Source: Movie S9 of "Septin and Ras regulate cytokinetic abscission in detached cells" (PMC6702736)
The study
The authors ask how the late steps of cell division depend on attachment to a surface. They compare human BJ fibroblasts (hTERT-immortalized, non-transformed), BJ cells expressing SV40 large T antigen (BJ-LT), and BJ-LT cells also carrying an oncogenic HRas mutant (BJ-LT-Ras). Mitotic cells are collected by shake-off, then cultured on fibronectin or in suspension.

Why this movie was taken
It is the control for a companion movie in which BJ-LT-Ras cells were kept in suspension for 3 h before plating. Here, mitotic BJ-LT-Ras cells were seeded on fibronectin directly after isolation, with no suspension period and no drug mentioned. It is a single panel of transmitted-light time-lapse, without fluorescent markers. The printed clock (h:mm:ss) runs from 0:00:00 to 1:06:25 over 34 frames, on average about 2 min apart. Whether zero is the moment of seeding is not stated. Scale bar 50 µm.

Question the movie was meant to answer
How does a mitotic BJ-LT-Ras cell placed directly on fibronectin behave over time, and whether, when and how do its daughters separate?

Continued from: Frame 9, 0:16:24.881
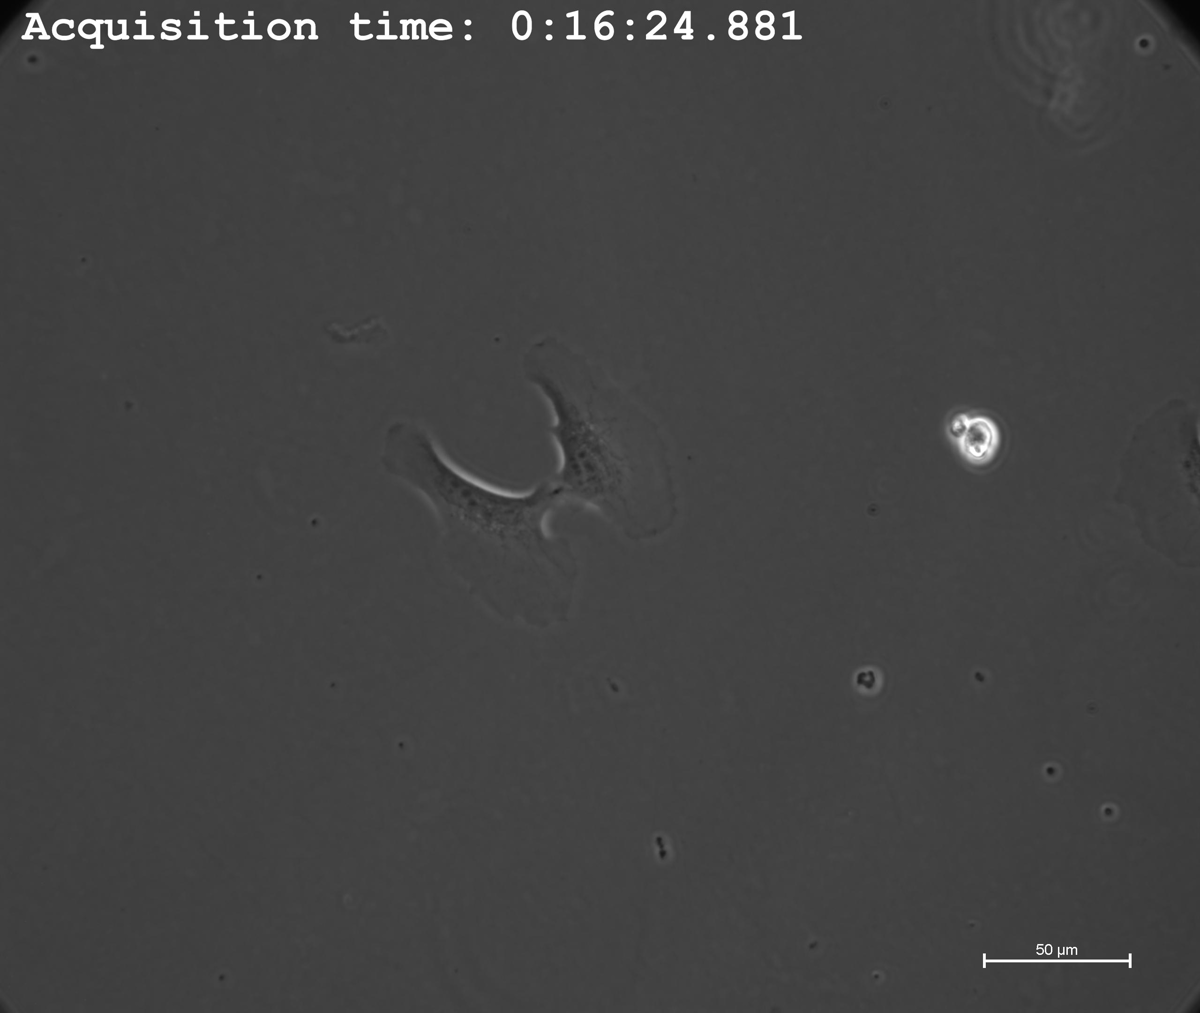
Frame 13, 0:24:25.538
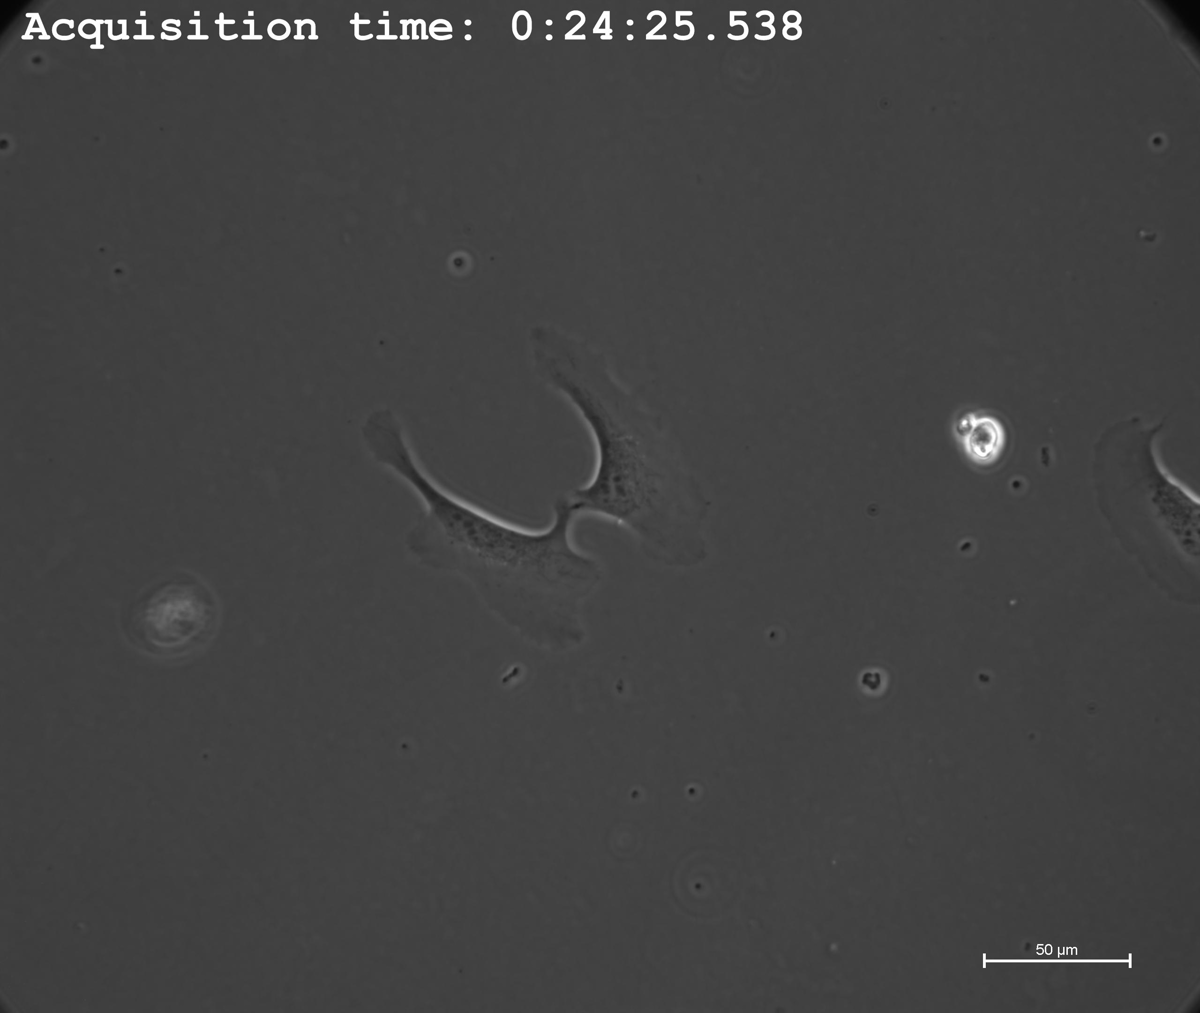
The daughters are now drawing the link between them out into a visible strand, which earlier outward pulling had barely done. The initially smaller daughter's granular body has backed away, leaving a short stalk leading to the dark bar, so the connection is roughly 5 µm longer, mainly on that side. It is still continuous, so abscission is not evident; the stalk is probably body cytoplasm and cortex drawn out beside the putative midbody.

Both sisters also show a stable cluster of dark, compact bodies in the cell centre, clearest in the larger one. These are probably nucleoli re-forming in rebuilt nuclei, although vacuoles could look similar.

Both facing edges retracted about 8-12 µm. The larger daughter's cusp vanished early, leaving one smooth arc, consistent with a lingering adhesion letting go. Its outer lamella meanwhile advanced about 10 µm at the far end. The smaller daughter's arm thinned to a stalk with a small terminal paddle, and a new flank protrusion formed, so Rac-driven protrusion is probably being redistributed as actomyosin tension rises between adhesions.

The neighbour entering the field shows the same crescent-shaped rear and broad front. The budded cell remains round.

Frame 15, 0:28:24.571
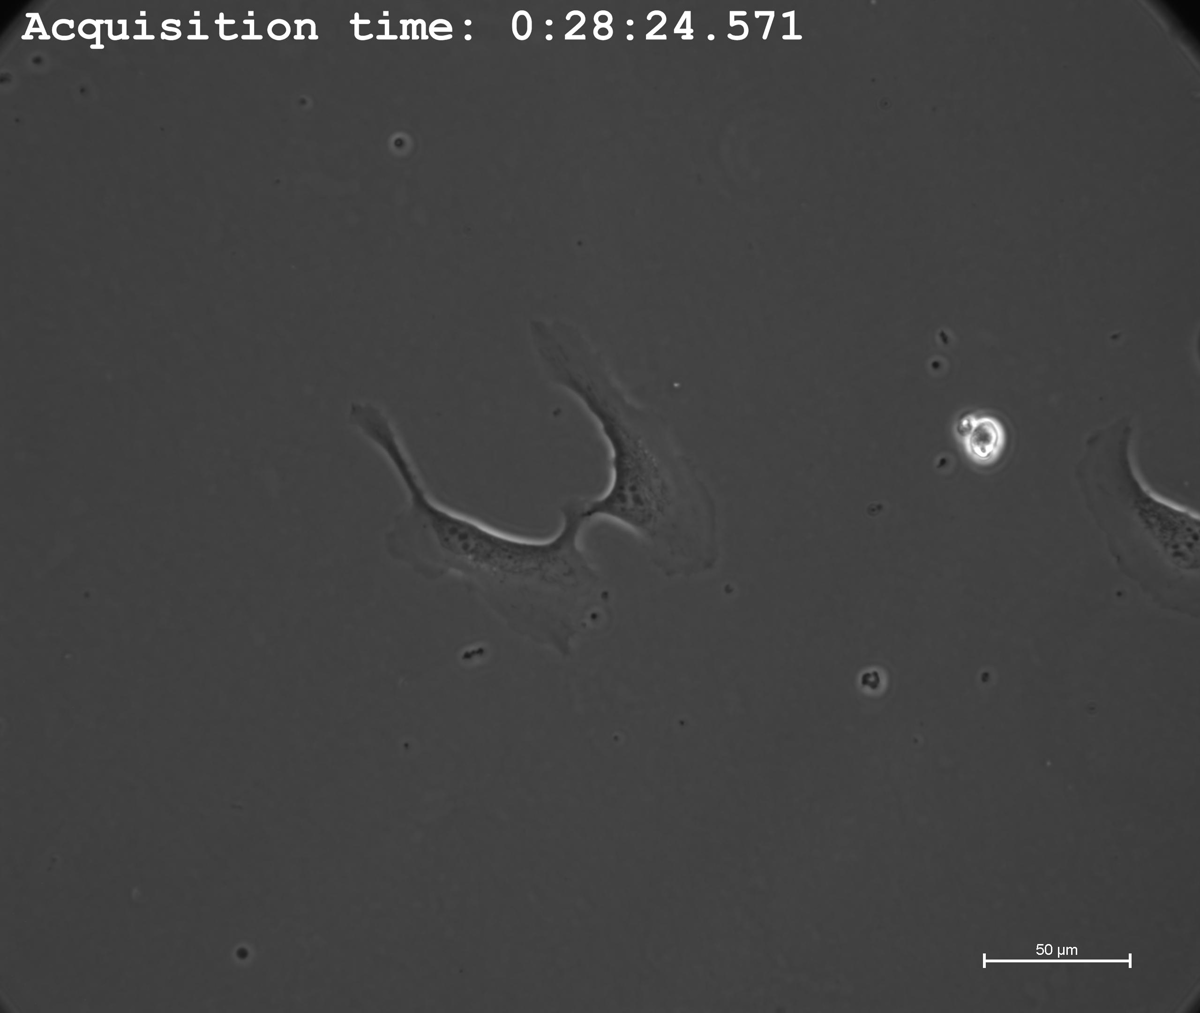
The initially larger daughter is now doing more of the towing, so the link is being drawn out on its side too. Its facing edge retracted about 5 µm, while its outer lamella advanced 3-4 µm. A short taper now separates its granular body from the dark bar, and the bar shifted roughly 5 µm toward this daughter. That displacement suggests the link transmits tension between the sisters, although the smaller daughter's neck could also be extending actively. The strand remains continuous, so there is still no sign of abscission.

The larger daughter's rear has become slightly scalloped, perhaps because adhesions are releasing unevenly under myosin contraction. The smaller daughter is pulling in several directions: its side arm lengthened by about 8 µm as the stalk thinned, its flank protrusion advanced by a similar amount, and its main lamella narrowed to a point. Competing protrusions like these would probably divide its traction rather than focus it on the link.

The adherent neighbour keeps advancing, while the budded cell remains unspread.

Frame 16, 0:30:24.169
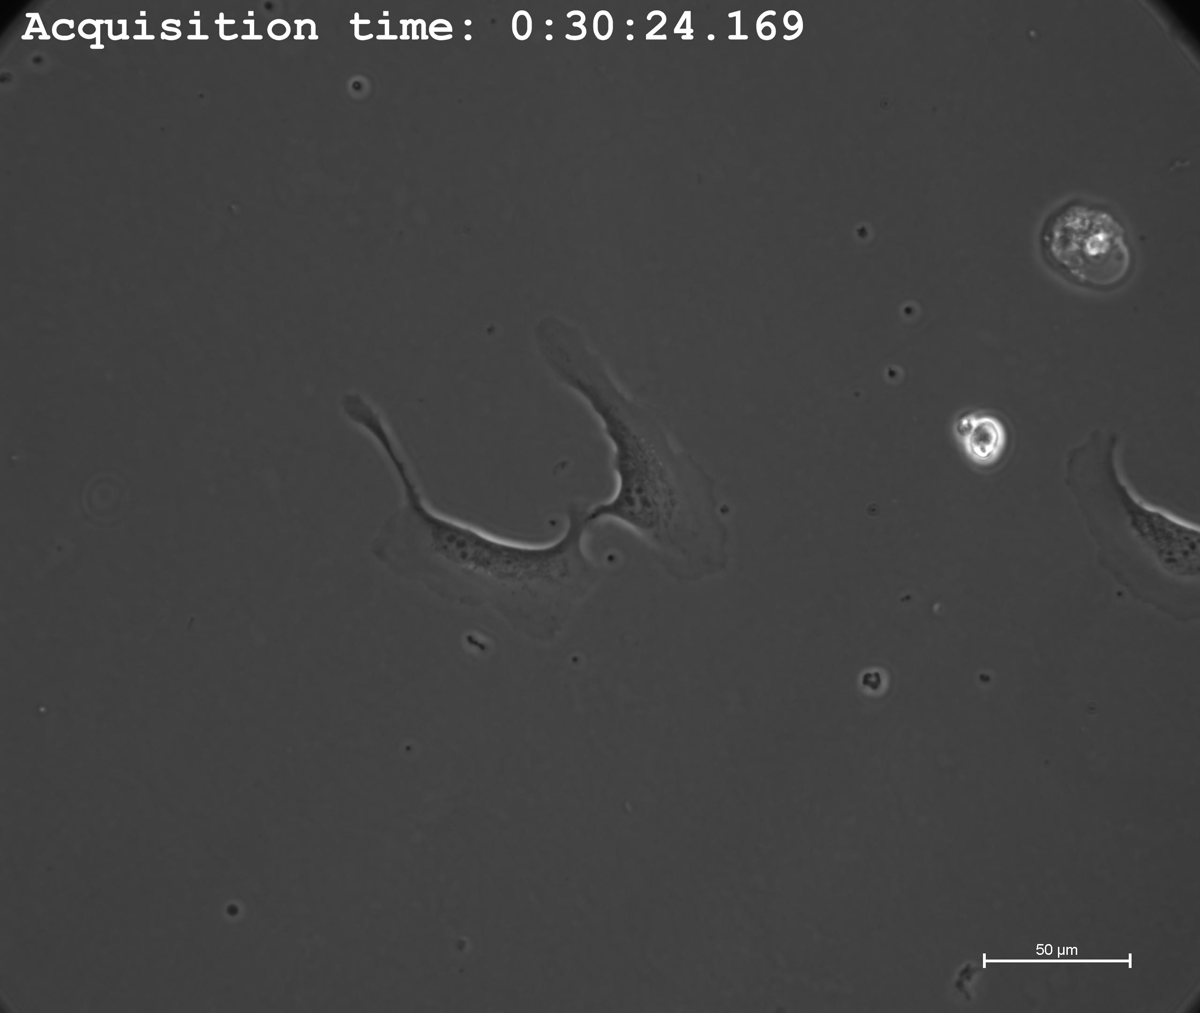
The initially larger daughter keeps towing, and the link on its side is becoming a thinner, better-defined strand. Its outer lamella advanced about 3 µm and its facing edge withdrew about 2 µm, while the junction with the dark bar shifted a similar distance toward it. The link therefore still seems to be carried along under tension more than stretched. It remains continuous, so there is no sign of abscission.

The smaller daughter is redistributing its protrusions. The pointed tip of its main lamella retracted roughly 5-7 µm into a blunter edge, while its flank advanced about 5 µm and its side arm crept 3-4 µm farther out. Adhesions at the old tip probably released as Rac-driven actin assembly continued elsewhere, though the lamella's thin margin is faint.

The adherent neighbour advanced another 4-5 µm. A granular, blebbed cell appeared within this interval, too fast for crawling, so it probably drifted in unattached; the budded cell remains round.

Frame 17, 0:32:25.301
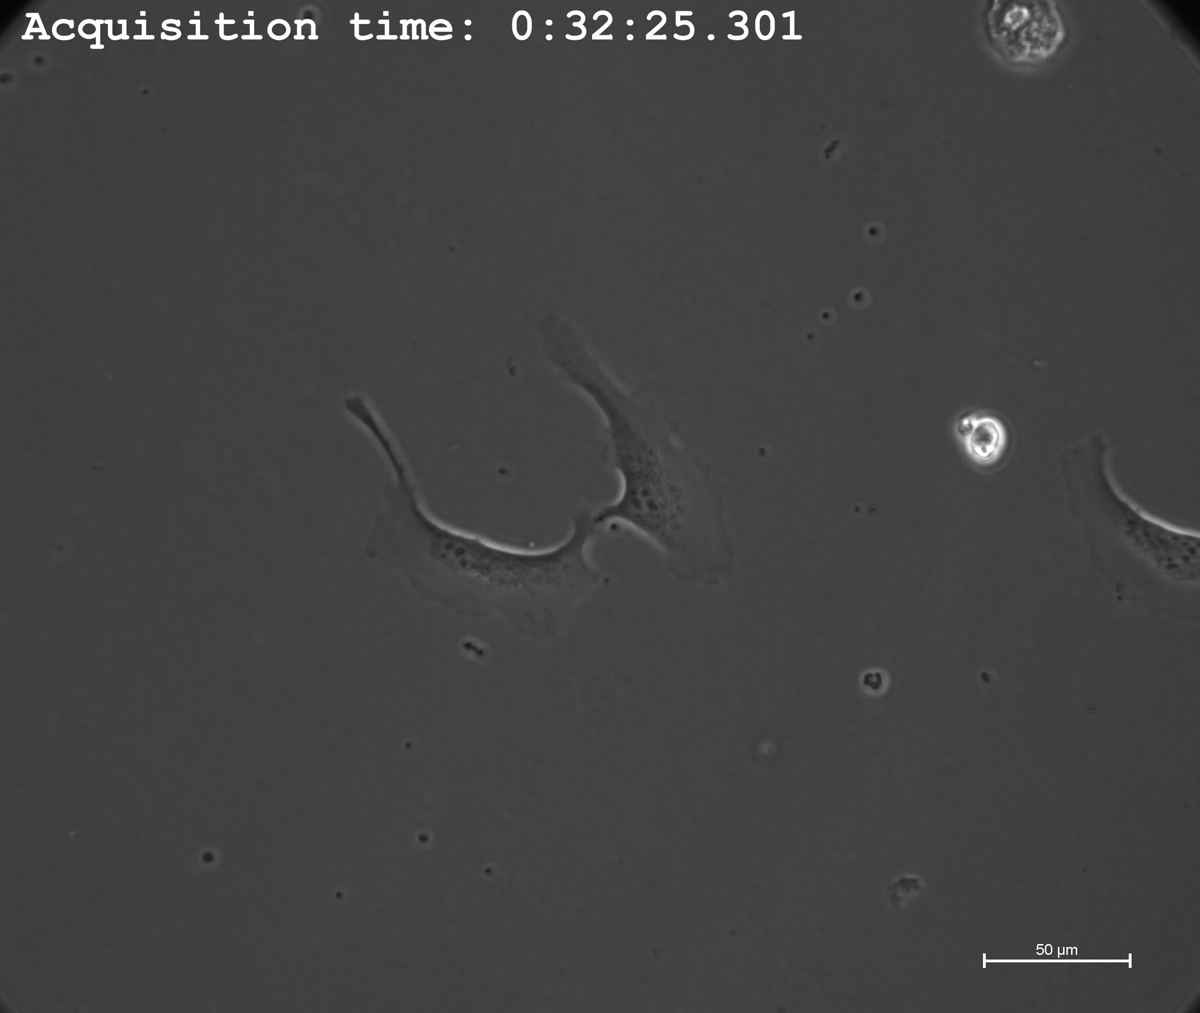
The sisters keep crawling apart without visibly lengthening their link, so traction is still reshaping the cells rather than breaking the bridge. The initially larger daughter's lower outer lamella gained about 3-4 µm and the junction shifted another 2-3 µm toward it, but the strand on its side is no longer than before. The strand remains continuous, and abscission is not evident.

The larger daughter is starting to protrude toward its sister. The middle of its scalloped rear lost its bright, steep rim, and a faint fringe now lies about 3-4 µm beyond it, while the rim nearest the neck stays bright and concave. Actin assembly has probably begun to overcome myosin II contraction along that stretch. Its edge along the opposite bay is drawn into a longer, clearer line. The smaller daughter's facing edge withdrew about 2 µm and its flank advanced about 3 µm, while its side arm stalled and its terminal paddle narrowed, suggesting that protrusion there is fading.

The adherent neighbour advanced about 2 µm as its rear retracted slightly more. The granular cell moved roughly 75 µm, confirming passive drift; the budded cell remains unspread.

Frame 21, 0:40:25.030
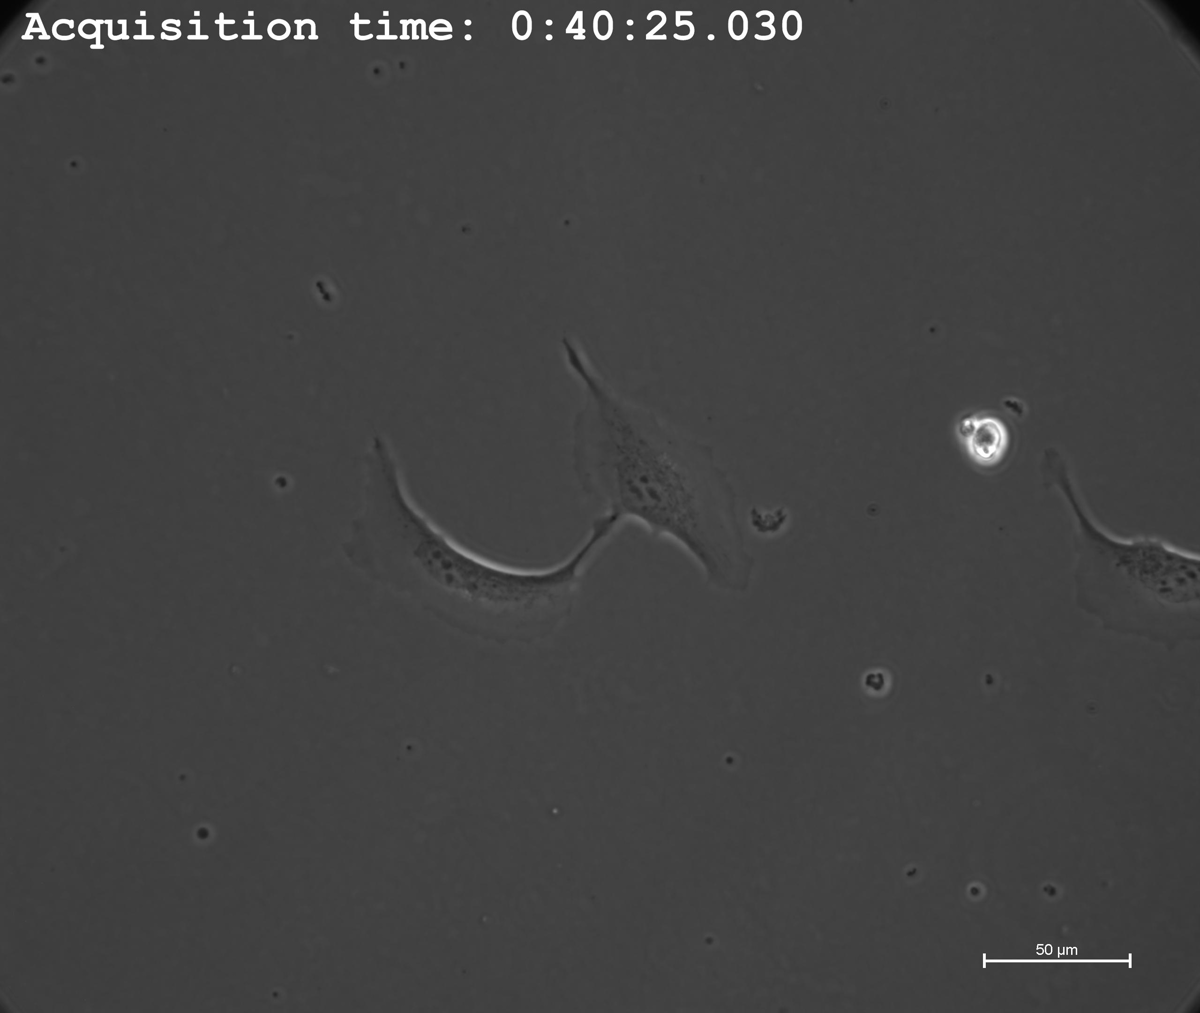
The sisters have now drawn their link out into a distinct tether, which the previous intervals had hardly done. The initially smaller daughter's broad end beside the neck narrowed into a taper roughly 20-25 µm long, and the bay on that side opened into a wide V. Lamella withdrawing around the neck, probably by adhesion release and myosin II contraction, helped expose this strand, so not all its length is stretched midbody bridge. The dark bar persists at the larger daughter's edge and is still the best midbody candidate. A second, broader swelling emerged just beyond it, on the smaller daughter's side, from 0:38; it is probably cytoplasm left as the neck thinned. The tether remains continuous, with no visible abscission.

The larger daughter also changed polarity: the fringe on its concave rear spread into a broad, faint lamella extending into the gap, probably by Rac-driven protrusion, so the cells are no longer strictly back to back. Its upper arm thinned and shortened by about 10 µm, while the smaller daughter's arm retracted about 16 µm as its flank advanced. A nuclear outline is beginning to show around the larger daughter's dark bodies, which supports reading them as nucleoli.

The adherent neighbour's arm narrowed as its front advanced; the budded cell remains unspread.

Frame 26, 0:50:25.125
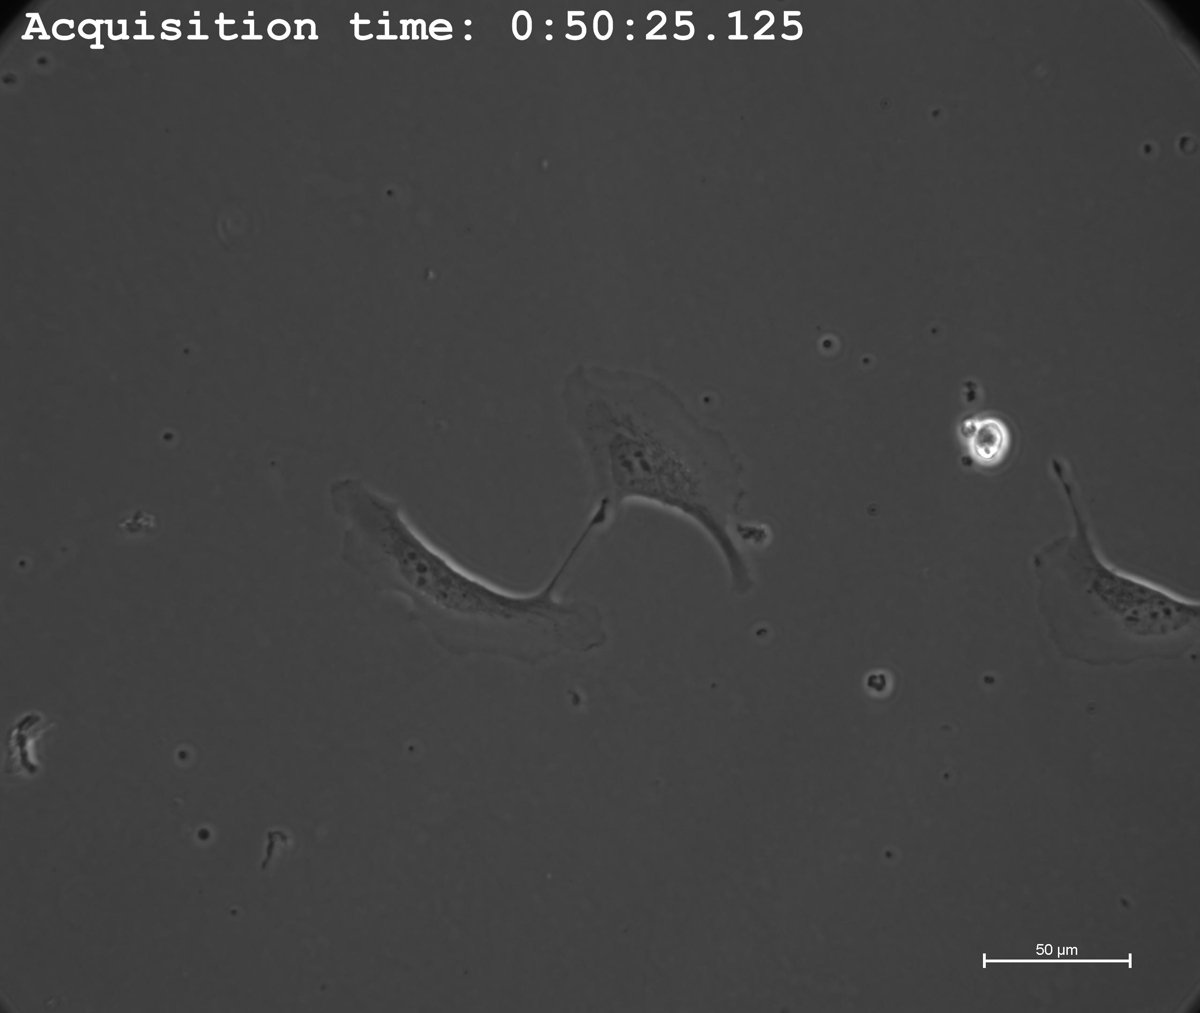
The link between the sisters has been drawn into a thin, straight thread, as expected for a late intercellular bridge under tension. The initially smaller daughter's taper narrowed mostly by about 46 min, and the link gained roughly 15 µm, reaching about 40 µm edge to edge. Its straightness suggests that it bears load. The dark bar, now a compact bead, and the swelling just beyond it stay beside the larger daughter, so most thinning was on the other side. Together they span about 8-10 µm; the bead remains the likelier midbody, and the swelling probably holds trapped cytoplasm. The thread still appears continuous, with no evident abscission.

Both daughters meanwhile changed polarity. The larger one withdrew its upper arm and filled that end with a broad lamella, while its opposite end became a narrow tail behind a taut, concave rear. The smaller one replaced its side arm with a blunt lamella and protruded past the thread's attachment, which now sits along its flank. Rac-driven protrusion has probably shifted to the ends of both cells, so their pull is no longer simply back to back. The larger daughter's dark bodies now lie inside a clear nuclear outline, which favours nucleoli.

The adherent neighbour's lamella advanced about 13 µm; the budded cell remains unspread.

